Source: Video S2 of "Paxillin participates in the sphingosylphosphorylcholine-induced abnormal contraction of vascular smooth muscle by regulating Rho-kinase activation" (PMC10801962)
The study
The authors ask whether paxillin, a focal adhesion protein, has a role in how vascular smooth muscle responds to sphingosylphosphorylcholine (SPC), a lipid linked to blood vessel spasm. They use cultured human coronary artery smooth muscle cells with paxillin knocked down, and mice lacking paxillin in smooth muscle.

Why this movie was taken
It is listed as the paxillin shRNA half of a pair; the other movie shows control shRNA cells. Cells carrying lentiviral shRNA were grown to 90–100% confluence, kept 48 h without serum or growth factors, then given 30 µM SPC. Single panel, greyscale transmitted-light view; no fluorescent marker is described. One image every 30 s for 30 min; the printed clock runs 0:00:00 to 0:30:00. Scale bar 100 µm. Unsure: no label in the frames names the shRNA, so paxillin shRNA rather than control rests on the file number and caption alone. The exact moment of SPC addition relative to the first frame is not stated.

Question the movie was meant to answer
Do the shape and area of these cells change over 30 min with SPC, and if so, how, when and in which cells?

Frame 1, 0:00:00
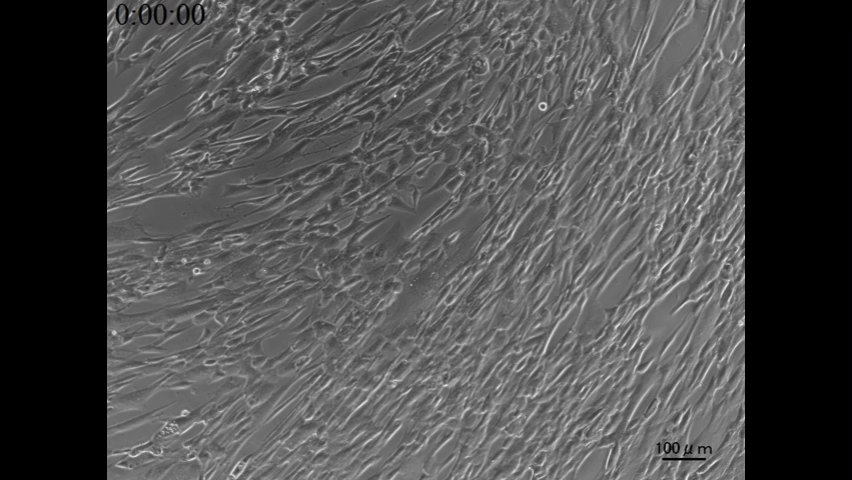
These are human coronary artery smooth muscle cells in a nearly confluent sheet, held to the dish by focal adhesions where integrins connect to actin stress fibres. Myosin II pulls on those fibres, so a cell's area reflects the balance between contractile force and adhesion. In other work on vascular smooth muscle, SPC acts through Fyn and Rho-kinase to keep myosin light chain phosphorylated without needing a sustained rise in calcium, giving the strong contraction linked to vasospasm. Paxillin is an adaptor at the adhesions, where it could relay that signal or transmit the force. If it is needed, knocked-down cells should shorten or retract little; the file number and caption alone identify these as knockdown cells.

At the start the cells look spread and mechanically settled. Most are long spindles packed side by side in streams that curve across the sheet, with some shorter, polygonal cells in the centre. Smooth areas between them are bare dish or very thin, flat cells, which unlabelled optics cannot reliably separate. The few small, round, bright bodies are probably loose or dying cells, perhaps after 48 h without serum. No widespread rounding is evident, but if SPC is already present, an early response could have begun. This single frame is the baseline for shape and area.

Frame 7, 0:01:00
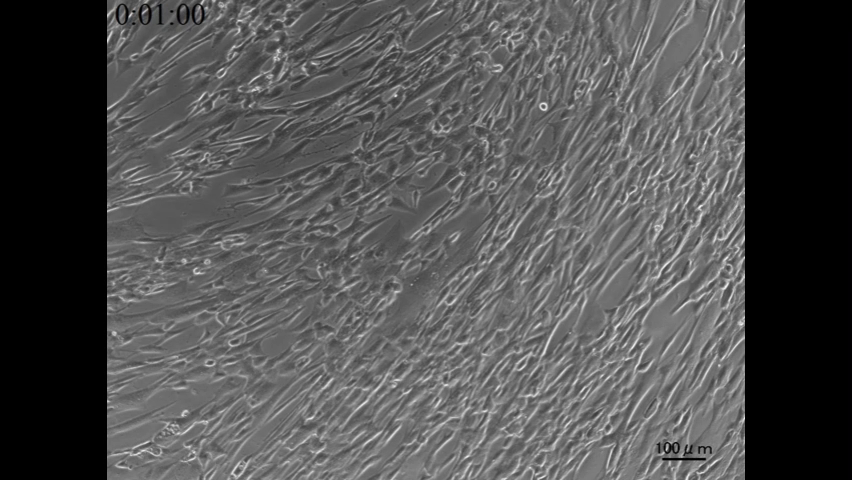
Most of the sheet still holds its tension and adhesion in balance: the long spindle cells keep their length, alignment and contacts, and the smooth areas between them have not clearly widened. A few small cells among the shorter, polygonal ones in and above the centre may be shortening, since their outlines become more compact and bright-edged. That contrast fits a cell growing thicker as its edges draw in, although the final image is slightly crisper overall, so a small focus change could contribute.

The clearest event is in the upper centre. Within the first 30 s a faint, flat oval cell there is replaced by a bright, bean-shaped body next to a smooth patch, as expected if it recoils abruptly from the dish. The large rounded cell beside it stays in place but pushes out a thin, smooth bulge, probably a bleb, where cortical pressure lifts membrane off the actin. SPC-driven myosin activation could cause both, but so could injury or weak attachment in one spot. There is no sheet-wide contraction yet, and one minute is too early to credit that to paxillin loss.

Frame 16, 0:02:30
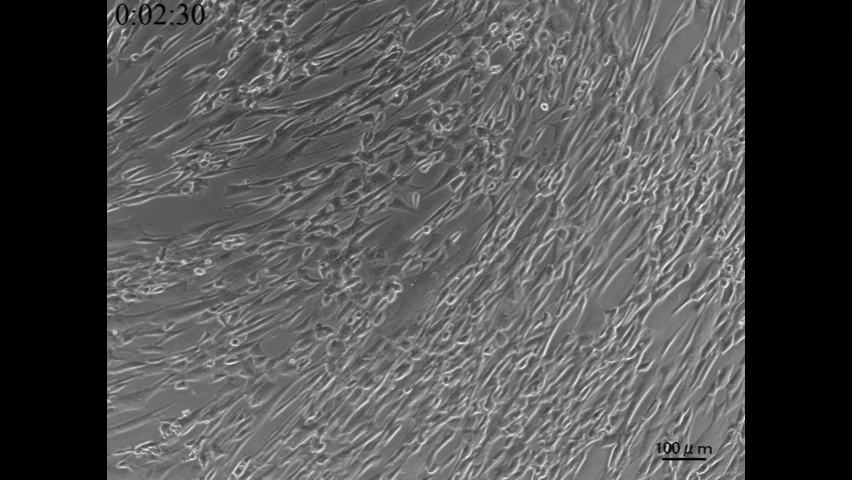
Scattered cells are now drawing in their edges while the sheet as a whole holds. More of the short, polygonal cells in the centre and upper centre, and others below and to the left, have become compact and bright-rimmed, as expected when a cell shortens and thickens. A few short cells among the right-hand spindles also draw into hooked or rounded outlines by 0:01:30, so the response is not confined to the centre. Beside the central clear area, one cell's lower end narrows and then forms a small rounded body by 0:02:00. Just above, another pulls into a compact shape over successive frames. A focus change could sharpen edges but would not remodel individual outlines this way, so the shortening suspected at one minute now looks real.

Most long, aligned spindles keep their length, and bare areas do not measurably widen. The patchy timing suggests that cells differ in myosin activation, in grip on the dish or neighbours, or in knockdown level. SPC acting through Rho-kinase probably drives the pull, but weakened adhesion would also let edges recoil. Without the control, paxillin's contribution remains open.

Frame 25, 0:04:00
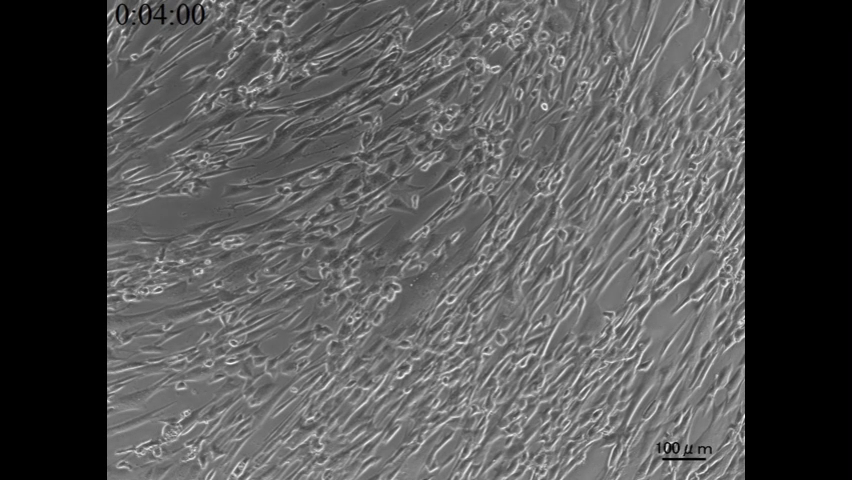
Individual cells keep shortening one by one, while the streams of long spindles still hold their tension. In the upper centre, just right of the cluster of short cells, one cell shrinks steadily from a faint elongated outline to a compact, bright-rimmed oval, most of it by 0:03:30. Its gradual pace fits myosin pulling against adhesions that give way little by little. Among the right-hand spindles, an angular cell at the lower end of a clear strip draws in its broad lower part between 0:03:00 and 0:03:30, leaving a small, bright, angular body on a thin thread. The cell was already anchored there, so this is part of a cell losing its grip, not a loose cell settling.

Several cells in the upper-central cluster also look rounder, and those that drew in earlier have not respread, so the shortening is sustained. Clear areas barely widen across the sheet. Low paxillin might limit the response to weakly held cells, but uneven knockdown or slow SPC signalling would look the same.

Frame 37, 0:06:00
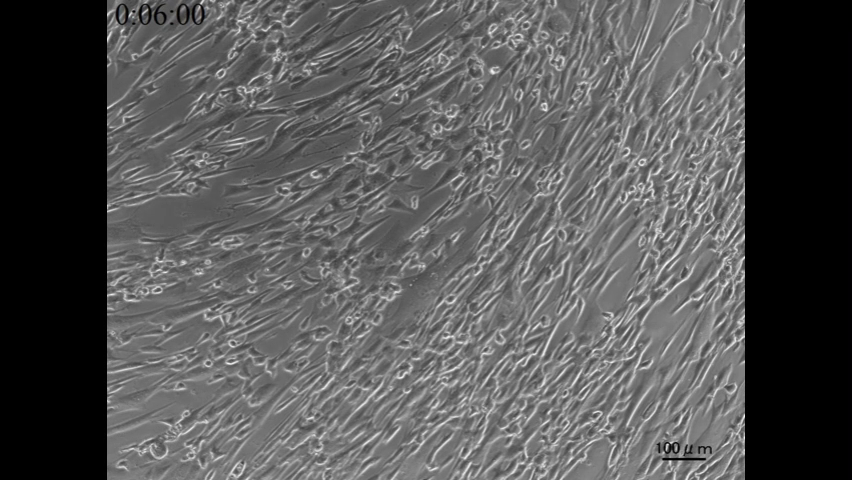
Contraction is reaching more cells, with more of the responders now on the right among the spindles, but it still proceeds cell by cell. Beside the clear strip right of centre, one spindle-shaped cell gives way to a compact oval between 0:04:00 and 0:05:00, and the strip opens slightly where it had been stretched. A neighbour higher up rounds and brightens, and several cells in the cluster just below it become more compact. On the central-left side, further short cells draw in to bright-rimmed ovals.

In the upper centre, the large rounded body beside the bean-shaped one keeps changing outline, bulging at 0:04:30 to 0:05:00 and then tightening by 0:06:00. This could be blebbing, where myosin-driven pressure pushes membrane off the cortex, though a dying cell would look similar.

Most spindles still keep their length and alignment, so responding cells are not pulling whole streams with them. Low paxillin could weaken force generation or its transmission through adhesions, but a slow SPC response remains possible.

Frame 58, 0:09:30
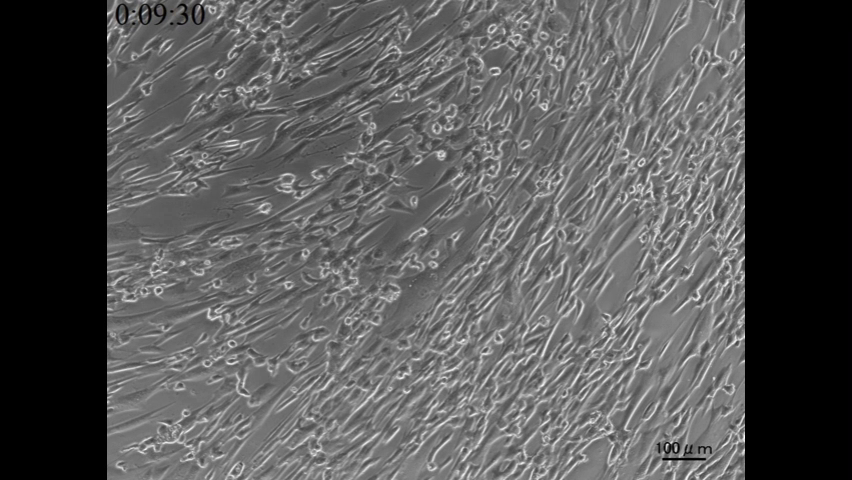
The cells are now giving way more often, and several collapse abruptly rather than shortening little by little. At the upper edge of the central clear area, an elongated cell recoils into a bright, compact ball between 0:06:30 and 0:07:00, then stays rounded with a lumpy outline. To its left, a bright round body appears between 0:08:00 and 0:09:00 where only thin cell outlines had been, and a neighbouring oval cell becomes angular and then bulges into a larger rounded shape by 0:09:30.

A sudden collapse after minutes of little change suggests tension building until the last adhesions fail. The lumpy outlines could be blebs from high cortical myosin activity, although injury would look similar.

Cells in the lower left also draw in, and none of the clearest responders has respread. Most spindles still hold their length, particularly on the right. Contraction is therefore not abolished here, but its strength relative to control cells cannot be judged.

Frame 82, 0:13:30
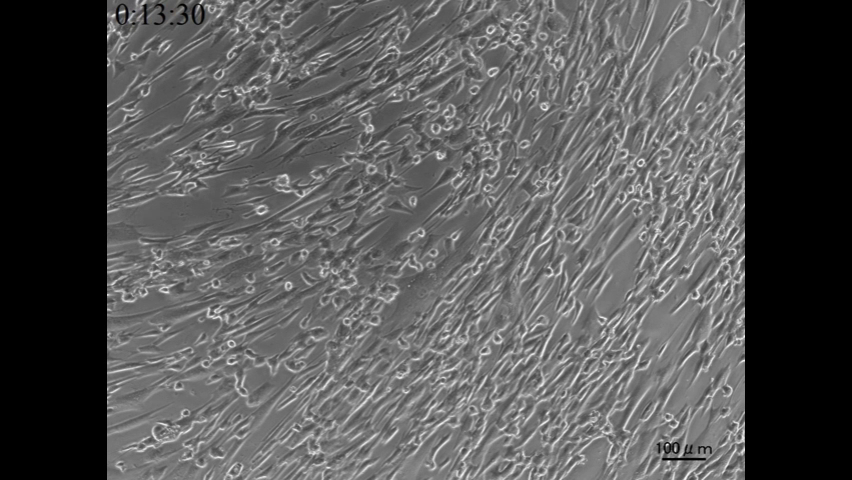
Contraction now breaks some aligned spindles as well as short cells. Among the lower-right spindles, a cell with a long, thin process about 90 µm long collapses between 0:12:00 and 0:12:30 into a compact, two-lobed body. Within the next 30 s its neighbour withdraws its own free end, and a bare patch begins to open between them. One failure following the other so closely suggests that the cells had been holding each other stretched, though a shared rise in myosin force would look the same.

Cells that have already contracted keep reshaping. The large rounded cell left of the central clear area becomes multilobed around 0:11:30 and then draws into a smaller, lumpy body, and its neighbour below becomes a smoother oval. In the lower left, a granular rounded mass pushes out a large, smooth lobe at 0:12:30 and again at 0:13:30, as it did earlier. Shape changes this quick fit blebbing, in which cortical myosin squeezes out membrane bulges and then pulls them back, though injury could still look like this.

The cells that contracted do not clearly respread, so tension probably persists or their adhesions do not re-form. Most spindles keep their length and the clear areas widen only slightly, so the collapses have not become a sheet-wide contraction. That fits weakened force transmission with low paxillin, but strong anchorage of the spindles would also explain it.

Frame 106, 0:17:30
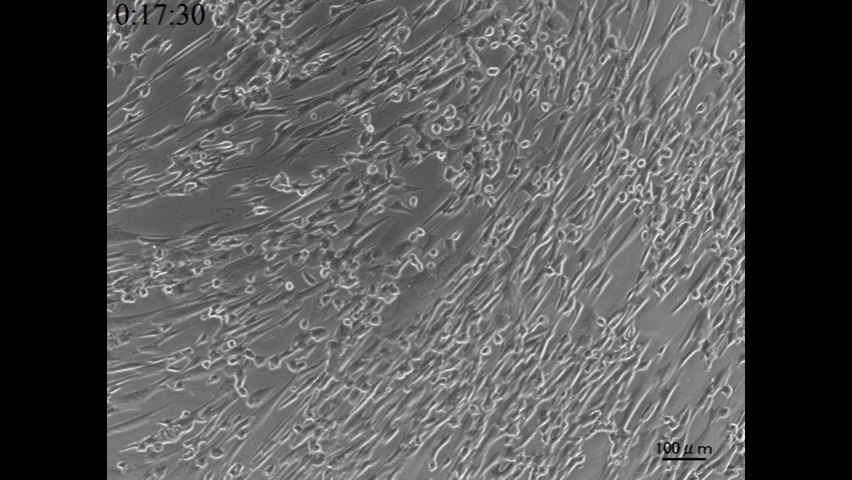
Tension is still overcoming single cells late in the movie, although recruitment stays sparse. The clearest case is a thin, wedge-shaped cell stretched along the right side of the central clear area. It holds its form until 0:16:30, shortens slightly by 0:17:00, then collapses by 0:17:30 into a bright, lumpy body against its neighbours, enlarging the bare patch. Such a delayed, fast recoil fits sustained myosin force pulling until its last adhesions fail, and the lumps resemble blebs. Among the lower-right spindles, the cell that had withdrawn its free end tightens into a knobbly body by about 0:15:00, and the gap it left is now a clear patch of roughly 4,000 µm².

Elsewhere, the rounded cells left of the clear area keep reshaping: the lumpy one becomes angular and its oval neighbour flattens slightly, without clearly respreading. In the lower left, the granular mass has pulled in its smooth lobe, as a bleb would.

Most spindles remain long and aligned. The response is therefore prolonged but confined to scattered cells and to the edges of gaps; low paxillin might limit its spread, but firm anchorage could too.

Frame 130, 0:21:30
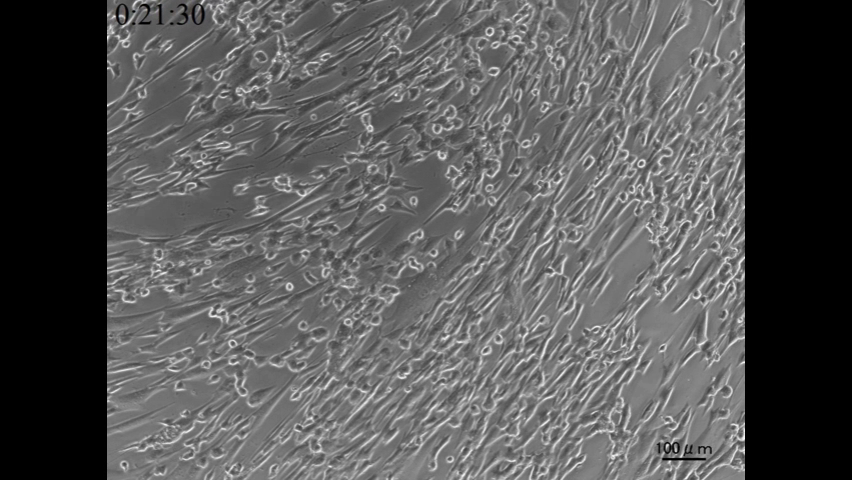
Tension is still building past what individual cells' adhesions can hold, and the newest failures include aligned spindles on the right. Beside the lower-right gap, a long spindle withdraws its upper end between 0:19:00 and 0:20:00 and shortens from about 135 to 70 µm while its other end stays attached, so the gap widens. Cells along the upper right edge of the clear strip there draw in, mostly between 0:18:30 and 0:19:30, to a bright, lumpy cluster. At the strip's lower end, an already compact cell loses its tethering thread and is pulled into an angular cluster. The strip grows by about 40%, from roughly 8,000 to 11,300 µm². Cells beside a gap have fewer neighbours to anchor them, which may be why they give way.

Left of centre, thin cells draw into bright ovals by 0:19:30, and a small round body emerges beside a pointed cell near the central clear area. In the upper left, a body that was already round shifts by about 25 µm after 0:20:30 and brightens, as if it had been pulled off its anchor. The collapsed wedge-shaped cell stays compact, so the loss of area is sustained.

Most spindles still hold, but this is clear spindle shortening, late in the movie. Low paxillin may slow the response rather than block it, though only control cells could show that.

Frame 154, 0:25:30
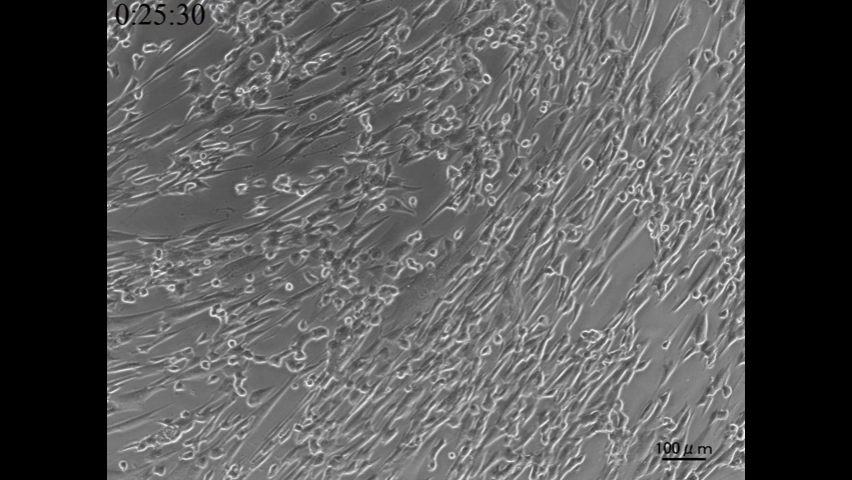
Contraction is now drawing neighbouring cells together as well as rounding single ones. Below and left of centre, several ovals and angular cells bordering a clear area are replaced between 0:22:30 and 0:23:30 by a smooth-edged, branching mass joined to a thin cell chain, which then holds its shape. Its inward-curving edges fit tension strung between the remaining anchor points, with cells pulling on each other through their contacts. Partial re-elongation of rounded cells is another possibility; apparent joining here need not mean fusion.

Just below, a faint, flat outline becomes a compact bright body within 30 s, another quick recoil. Among the lower-right spindles, the angular cluster noted at 0:21:30 has rounded into a lobed body, as blebbing or injury would produce.

Change again favours cells beside gaps, supporting weak anchorage as one factor. Most spindles still keep their length; the right-hand clear strip barely changes, while the gap below it widens by about a quarter. Even at 25 min the response stays local. Whether low paxillin confines it needs the control.

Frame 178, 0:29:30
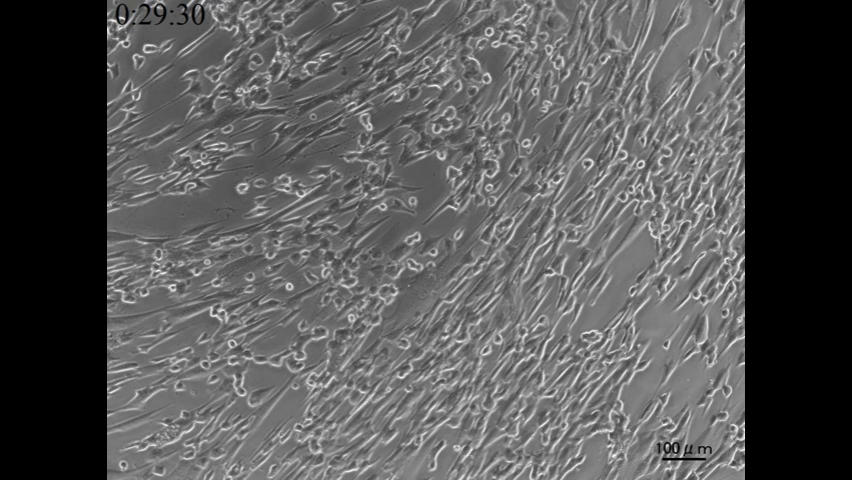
The sheet is close to a mechanical standstill: contracted cells stay contracted, and few new cells clearly give way. One that does is a thin, flat cell among the lower-left spindles, whose trailing end draws in by roughly 50 µm between about 0:26:30 and 0:28:30, leaving smooth, inward-curving edges. That gradual withdrawal fits myosin tension peeling a weakly held end from the dish. Left of the central clear area, the angular group becomes lumpier. In the upper centre, a rounded cell's lower edge straightens and its body turns granular. Such local reshaping fits residual cortical myosin activity or blebbing, though injury is not excluded. The branching mass below and left of centre keeps its connections but looks more lobed, as expected if it is still several separate cells held under tension.

The clear areas barely widen, and no clear responder respreads. Over nearly 30 min, then, lasting area loss has occurred mainly in scattered short cells and cells beside gaps, while most aligned spindles keep their length. SPC probably sustains the force through Rho-kinase; low paxillin could limit its transmission, but strong anchorage or uneven signalling remains possible without the control.

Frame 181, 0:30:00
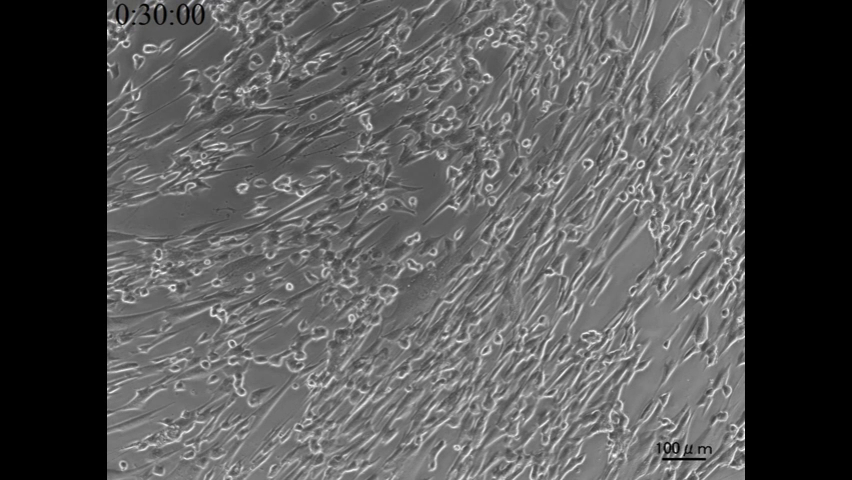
Over the last 30 s the sheet holds its contracted state: no spread cell clearly gives way, no rounded cell respreads and the clear areas keep their outlines. The movement left is in cells that had already rounded. In the upper centre, the rounded cell whose lower edge had straightened pushes out a smooth, blunt lobe about 30 µm wide and 10 µm deep. Left of the central clear area, the lumpy group swells into a broader, smoother-edged lobed body. Bulges that form within half a minute fit blebs filling under cortical myosin tension, though injured cells could do the same.

By 30 min, lasting area loss is still concentrated in short cells and cells beside gaps, and most aligned spindles remain long. These cells can therefore still contract, if the knockdown assignment is right. Low paxillin may weaken how SPC-driven force is generated or passed to the adhesions, but this movie alone cannot separate that from firm anchorage, uneven knockdown or serum-starvation damage.

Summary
Smooth muscle cells hold their shape by balancing actomyosin pull against focal adhesions and neighbour contacts. In other work, SPC raises that pull through Fyn and Rho-kinase, and human coronary artery cells given SPC do not relax again (PMC9857160); paxillin could help relay or anchor the force. At 0:00:00 the sheet was mostly long, aligned spindles with shorter cells in the centre. Scattered short cells began to draw in within the first 2.5 min, on the right as well as in the centre. Compact cells with a closed bright rim, roughly counted, rose from 4 at the start to 11 by 0:04:00, 28 by 0:13:30 and 32 by 0:21:30, then rose no further. Abrupt collapses came at about 0:07:00, 0:12:30 and 0:17:30, and by 0:20:00 even a long spindle beside a right-hand gap had shortened to about half its length. Smooth, clear area stayed near 4% of the field for 6 min, then doubled to about 8% by 0:25:30 and levelled off. Contracted cells showed no clear respreading, though several kept changing outline, probably by blebbing. At 0:30:00 the sheet was nearly still, and many spindles remained long and aligned. Contractile force therefore overcame adhesion in many individual cells without collapsing the sheet.

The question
Yes, shape and area change, but unevenly. Many short cells, and some spindles beside gaps, lose spread area and become compact. Short cells start within the first minutes and more join until about 0:21:30; gaps open mainly between 0:06:00 and 0:25:30. The right-hand strip grows from about 4,700 to 12,500 µm², mostly after 0:16:00. Many packed, aligned spindles keep their length. The control shRNA movie shows a larger and earlier response: clear area rises from about 10% to 26% of the field, with nearly 6 points gained in the first 6 min against 0.3 here, and cells pull back into dense clusters around two large bare areas. That fits paxillin helping SPC-driven contraction become strong and widespread. It is one field of each kind, and the control sheet starts with more clear area, so sparser neighbours could also help it retract. Thin cells cannot be reliably separated from bare dish, so clear area is an indirect measure. The knockdown label rests on the caption, the time of SPC addition is unknown, and neither movie shows whether signalling, force or adhesion is weakened.

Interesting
First, short cells round while aligned spindles often hold. Mutual anchorage may resist contraction, or the cells may differ in knockdown or contractile state. The lower-right spindles suggest anchorage matters: when one collapsed at 0:12:30, its neighbour withdrew within 30 s. I am confident of the pattern, not the cause. Patterned single cells and aligned groups, stained afterwards for paxillin and phosphorylated myosin light chain, would separate these.

Second, some cells collapse within 30–60 s after many minutes of little change, as did the wedge-shaped cell by 0:17:30. Adhesions may fail once tension passes a threshold; I am moderately sure. Traction force microscopy with a fluorescent adhesion marker other than paxillin would show whether force rises gradually before release.

Third, a broad, flat, granular cell or patch just below the centre stays spread while its neighbours round. It may be a poorly contractile or senescent-like cell; I am unsure, since its borders are faint. Membrane labelling, contractile markers such as SM22α and senescence-associated β-galactosidase staining after imaging would test this.

